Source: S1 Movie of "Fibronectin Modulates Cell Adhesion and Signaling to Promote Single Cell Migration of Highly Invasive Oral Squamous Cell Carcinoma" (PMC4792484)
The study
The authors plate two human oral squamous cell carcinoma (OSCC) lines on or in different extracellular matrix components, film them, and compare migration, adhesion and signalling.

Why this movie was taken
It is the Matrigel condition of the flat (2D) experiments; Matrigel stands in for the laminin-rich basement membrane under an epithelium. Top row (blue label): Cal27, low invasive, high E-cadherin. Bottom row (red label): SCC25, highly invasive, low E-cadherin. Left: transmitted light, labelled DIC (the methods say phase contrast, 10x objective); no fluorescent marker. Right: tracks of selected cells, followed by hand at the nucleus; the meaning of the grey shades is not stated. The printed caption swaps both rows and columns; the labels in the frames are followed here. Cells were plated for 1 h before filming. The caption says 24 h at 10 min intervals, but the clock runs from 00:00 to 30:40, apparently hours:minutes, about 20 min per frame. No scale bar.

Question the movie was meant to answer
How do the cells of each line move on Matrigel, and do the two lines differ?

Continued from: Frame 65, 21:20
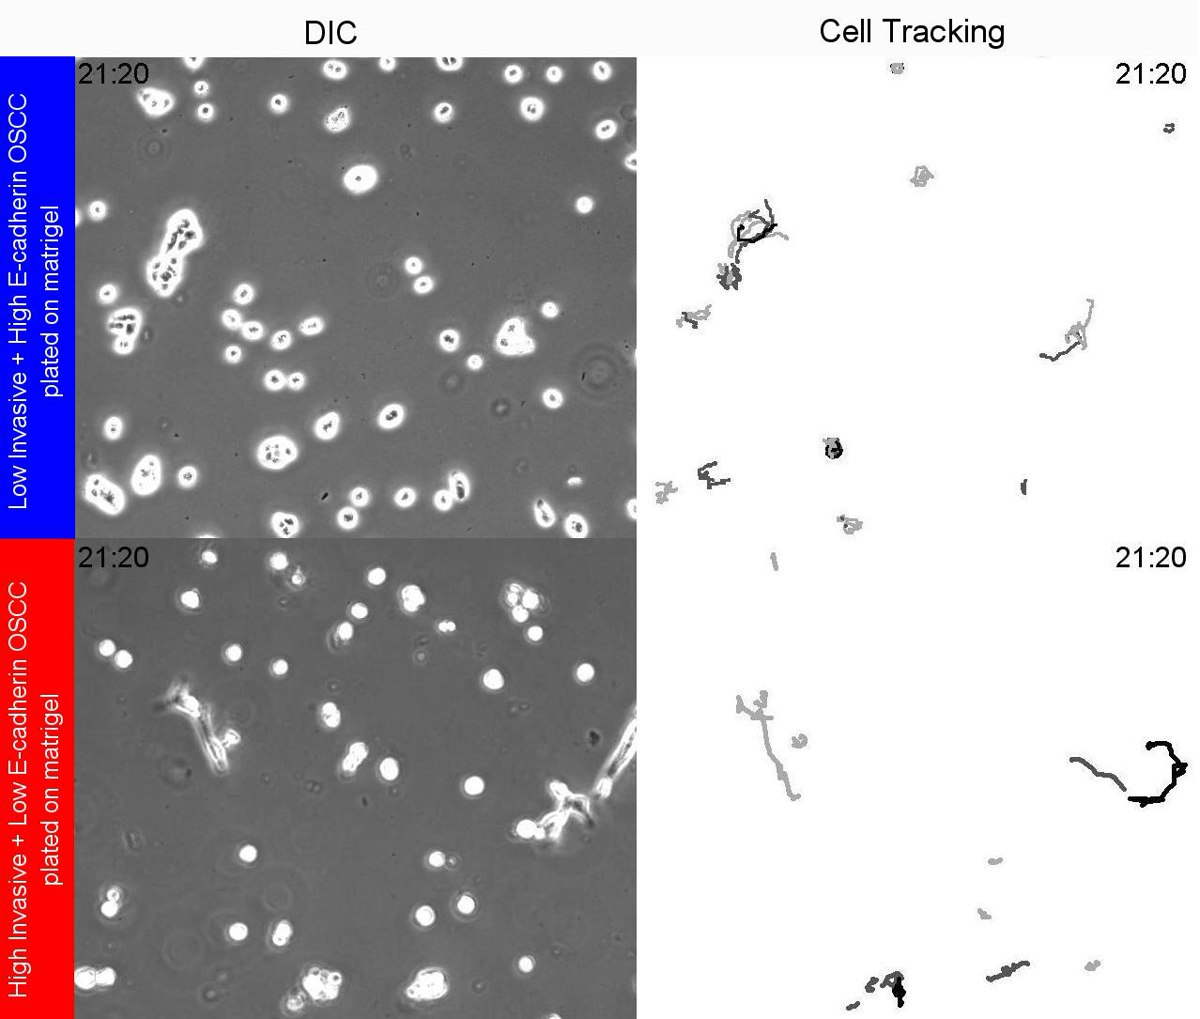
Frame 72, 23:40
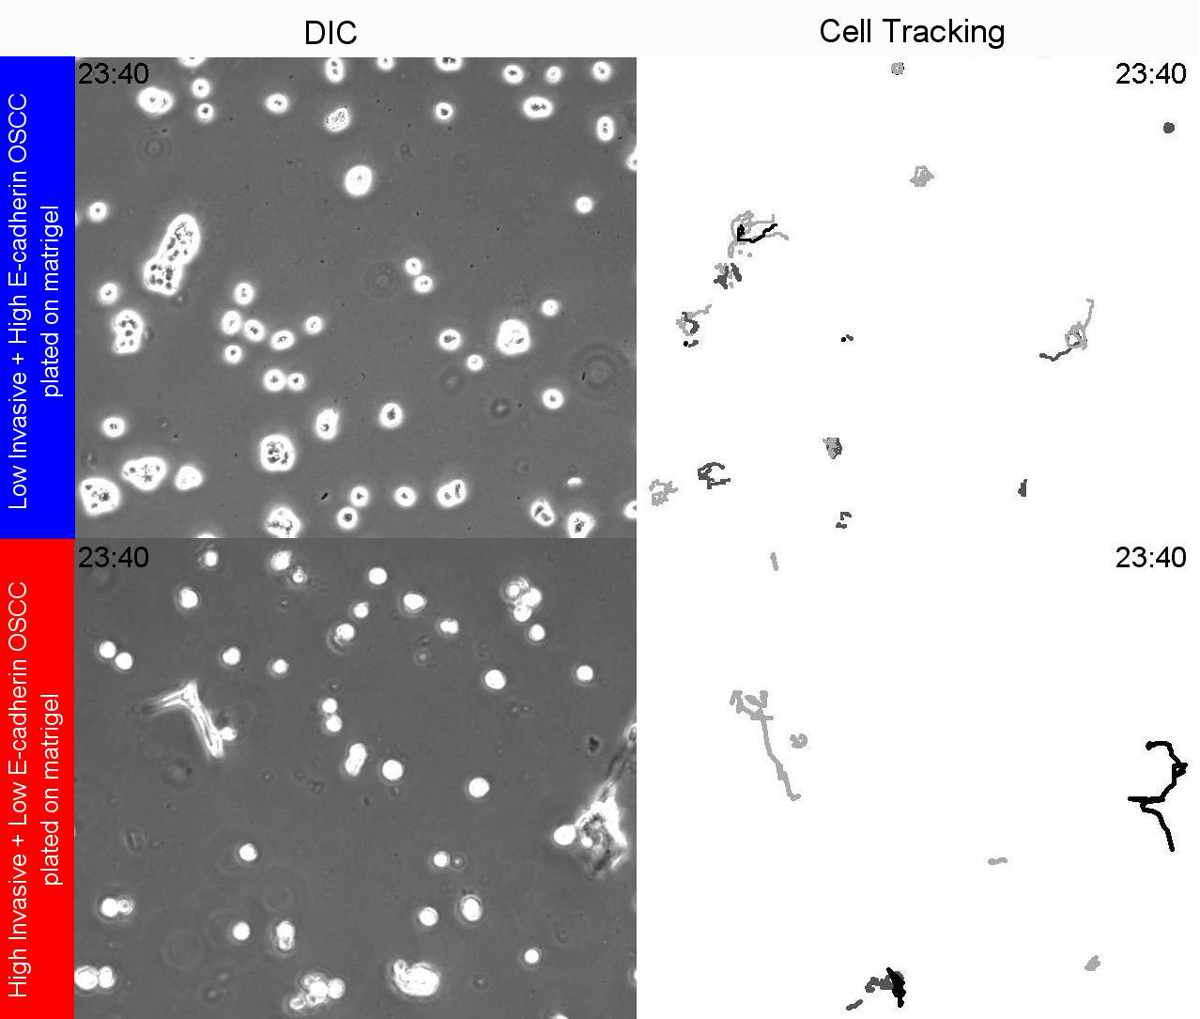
SCC25's edge network is collapsing into a compact multicellular mass that pulls its neighbours along. Mostly between 22:00 and 22:40, its branches fuse into a broad, angular patch, which then shifts toward the edge and downward. The darkest track turns sharply and follows it. The attached round cell moves about two cell diameters the same way without elongating, while unattached round cells nearby shift only about a quarter of a diameter. Towing through a cell contact therefore fits better than crawling, with actomyosin contraction the probable motor. This is the first sign of linked cells moving as a unit, although contraction accounts for part of it. The patch's pointed corners suggest adhesion sites under tension. At the mid-field strand's upper end, one of two short arms retracts while the other lengthens, leaving a bent strand, so these cells still protrude.

Nearby, the two halves of the cell that split at 14:00 round up and move apart to a narrow gap, as daughters of a division would.

In Cal27, the large group loses much of its waist and the teardrop rounds up, as junctional tension would predict. A lower clump turns from upright to sideways, but travels little.

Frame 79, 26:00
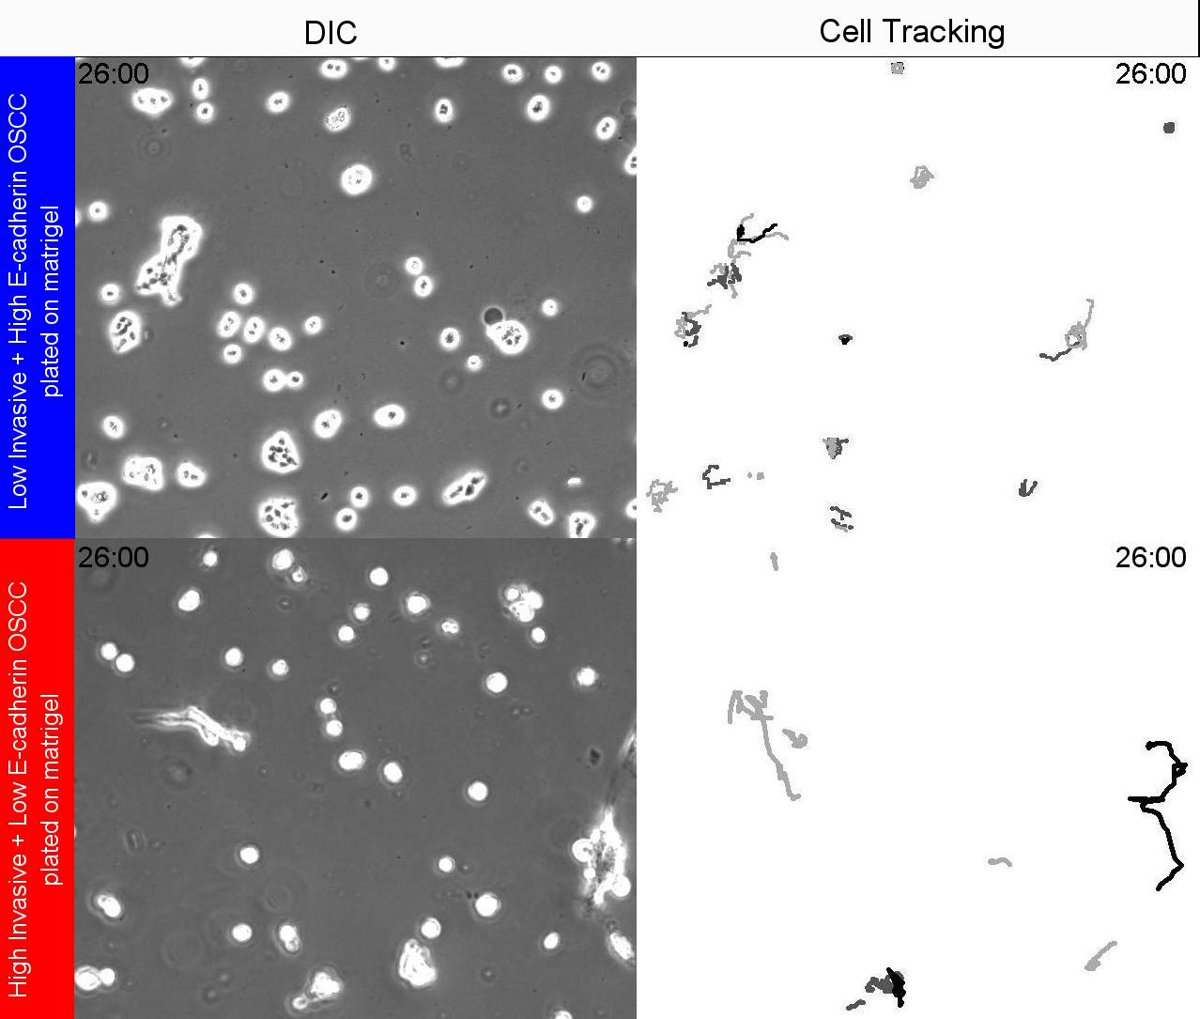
SCC25 strands are still contracting, and the cells attached to them are carried along. The edge patch narrows into a dense upright mass and moves further down; its attached round cell follows, and the dark track hooks back. In the mid-field, the bent strand straightens into one nearly straight bundle, and the adjacent round cell spreads and ends at its tip, as actomyosin tension with some active spreading would produce. Two round cells below the edge mass also shift toward that side without visible contact; matrix strain is plausible, but an elongated cell newly entering there makes guided crawling possible too.

Cal27 groups become less rounded. A touching pair lengthens into a slanted chain from about 24:00, by rearrangement or possibly division. In the large group, a narrow tail grows from the lower lobe from about 24:00, both lobes broaden around the waist, and the border is irregular well before 26:00. My earlier reading of steady rounding by junctional tension was therefore too simple: protrusion or uneven traction must oppose it. At the edge of the former teardrop, a dark sphere appears by 24:40, swells to about a cell's width by 25:20 and persists, perhaps a fluid-filled bleb or a swollen, dying cell.

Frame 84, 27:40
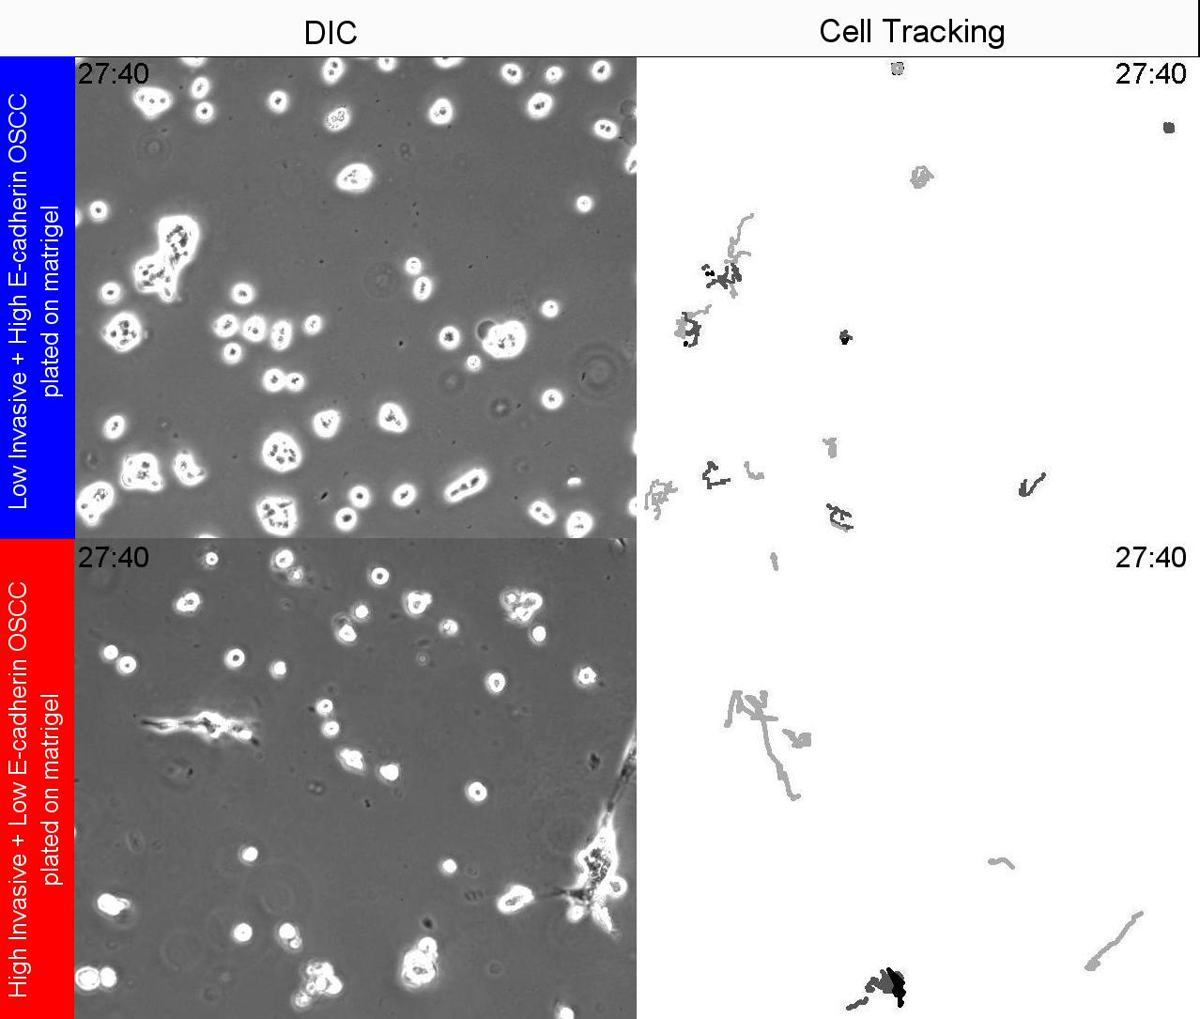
SCC25's edge mass is now recruiting neighbours. The tracked round cell that was approaching from below elongates on the way and joins its base by 27:40, as does the spindle cell at the field edge. A second round cell farther off stretches toward the mass from about 26:20. A thin process from the mass points to it at 27:40, although a focus change just before that frame may only have revealed the process. Elongation along the approach favours guided crawling over the purely passive drag I considered earlier, but traction through a process or the Matrigel could also pull a cell into this shape. Meanwhile the mid-field bundle swings and becomes beaded, keeping a long tail, so its tension is still being redistributed.

Cal27 still rearranges without visible recruitment of distant singles. One clump becomes triangular and another rounds up, while the large group keeps its waist. The cluster beside the dark sphere widens toward it and partly overlaps it; engulfment cannot be distinguished from simple overlap.

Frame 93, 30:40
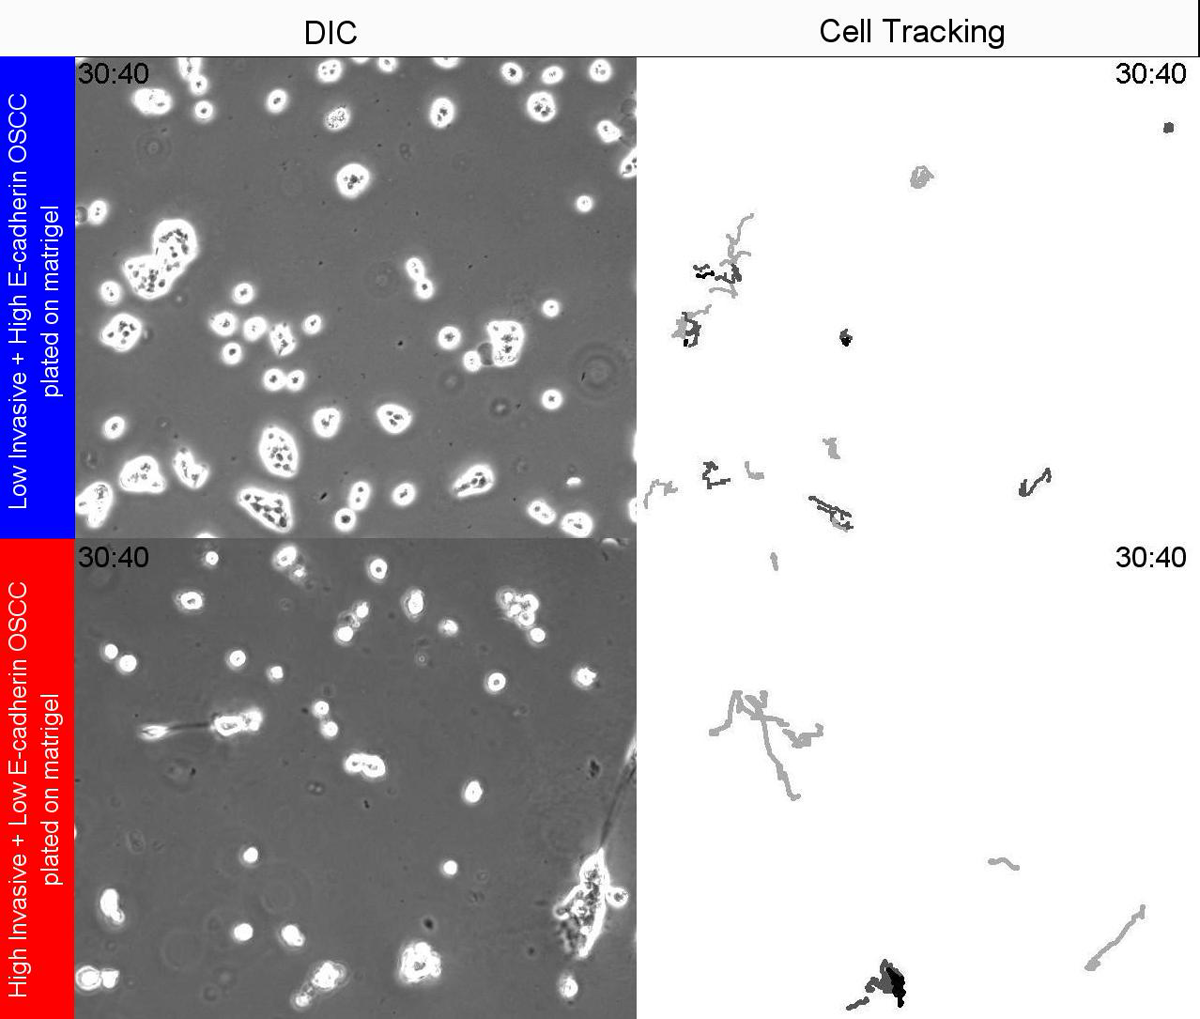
SCC25's edge mass finishes capturing its second recruit. The elongated cell closes the gap along the thin process, touches the mass by about 28:40, becomes a pointed arm and is drawn in by 30:40, while the mass shifts downward. Its long tether to the field edge remains, probably under tension. Crawling and pulling probably act together. In the mid-field, the bundle thins to a strand between two bodies whose tracks diverge, so the network can also stretch apart. Nearby, small round cells join into a short chain by 29:40.

Cal27 still reshapes its groups: a lower clump elongates along a slant with its tracked cells, and the large group thickens at its waist and loses its tail, so its outline is smooth again. Two adjacent singles come into contact, but no distant cell is recruited.

Both lines therefore end cohesive: Cal27 mostly rearranges existing groups, whereas a minority of SCC25 elongates, links and contracts. Most SCC25 cells stay round, and selected tracks cannot establish which line is faster, or that E-cadherin causes the difference.

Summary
Tumour cells on a basement-membrane gel turn actin protrusion and myosin contraction into movement through matrix adhesion and cell contacts; none of these molecules is labelled here. Both lines start round (00:00). Cal27 moves mainly inside existing groups. Neighbouring clumps join by 03:00 and 06:00, then compact, and their cells circulate; one clump turns about 260° in one direction between 08:00 and 14:20, as junctions that hold cells together would allow. Later the groups reshape irregularly with little net travel. Most SCC25 cells stay round and nearly still, though at least one probably divides (14:00). From about 08:00 a minority spreads, then elongates (12:00) and links into strands (13:40–14:20). One strand collapses into a mass that tows an attached cell (22:00–23:40), captures neighbours (27:40–30:40) and keeps a long tether. Another straightens, then stretches into two bodies joined by a thin strand. One picture is held from 14:20 to 21:00, so later clock times run 6 h 40 min ahead and the filmed time is 24 h.

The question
The movie answers partly. It shows different modes of movement. Cal27 cells stay in contact, circulating and reshaping groups (12:00, 26:00, 30:40). A few SCC25 cells elongate from separate positions, link, contract and recruit others (12:00, 14:20, 23:40, 27:40, 30:40). Both therefore become multicellular, but SCC25 moves as a linked unit only after assembly, and contraction explains part of that movement. The 14:40 "collective" label alone proves little, because it sits on a held picture. In the paper's films on laminin or fibronectin, many cells of both lines spread, and SCC25 cells travel widely as individuals, so the rounding here is at least partly a response to Matrigel. Speed and persistence cannot be ranked: the tracks are selected, some disappear and there is no scale bar. Nor can one field per line show that E-cadherin causes the difference.

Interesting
1. SCC25 neighbours elongate toward the contractile mass before joining it (26:20–30:40). Strained matrix or thin processes may guide them: between 12:00 and 14:20 unattached round cells nearer the strand already shifted slightly toward it. The approach is clear, the mechanism uncertain. Beads in the Matrigel with traction microscopy, plus myosin inhibition or laser cutting of processes, would separate guided crawling from pulling.

2. Only a few SCC25 cells become spindle-shaped and motile on Matrigel, although many spread on laminin or fibronectin. They could be a more mesenchymal subset or sit on locally different matrix; contaminating cells are possible. The heterogeneity is clear, its cause unknown. Keratin, vimentin and E-cadherin staining after filming, and replating sorted spindle cells, would test this.

3. Cal27 cells circulate within groups while most singles stay still (clearest at 12:00). Contact may promote motility on Matrigel, though better-adhered cells could simply be those in groups; in the laminin film some single Cal27 cells migrate, so contact is not always needed. Coordinated rotation is clear in one clump (08:00–14:20) but not sustained there later. Nuclear labelling, E-cadherin knockdown or blocking, and comparing singles with re-formed pairs would test it.

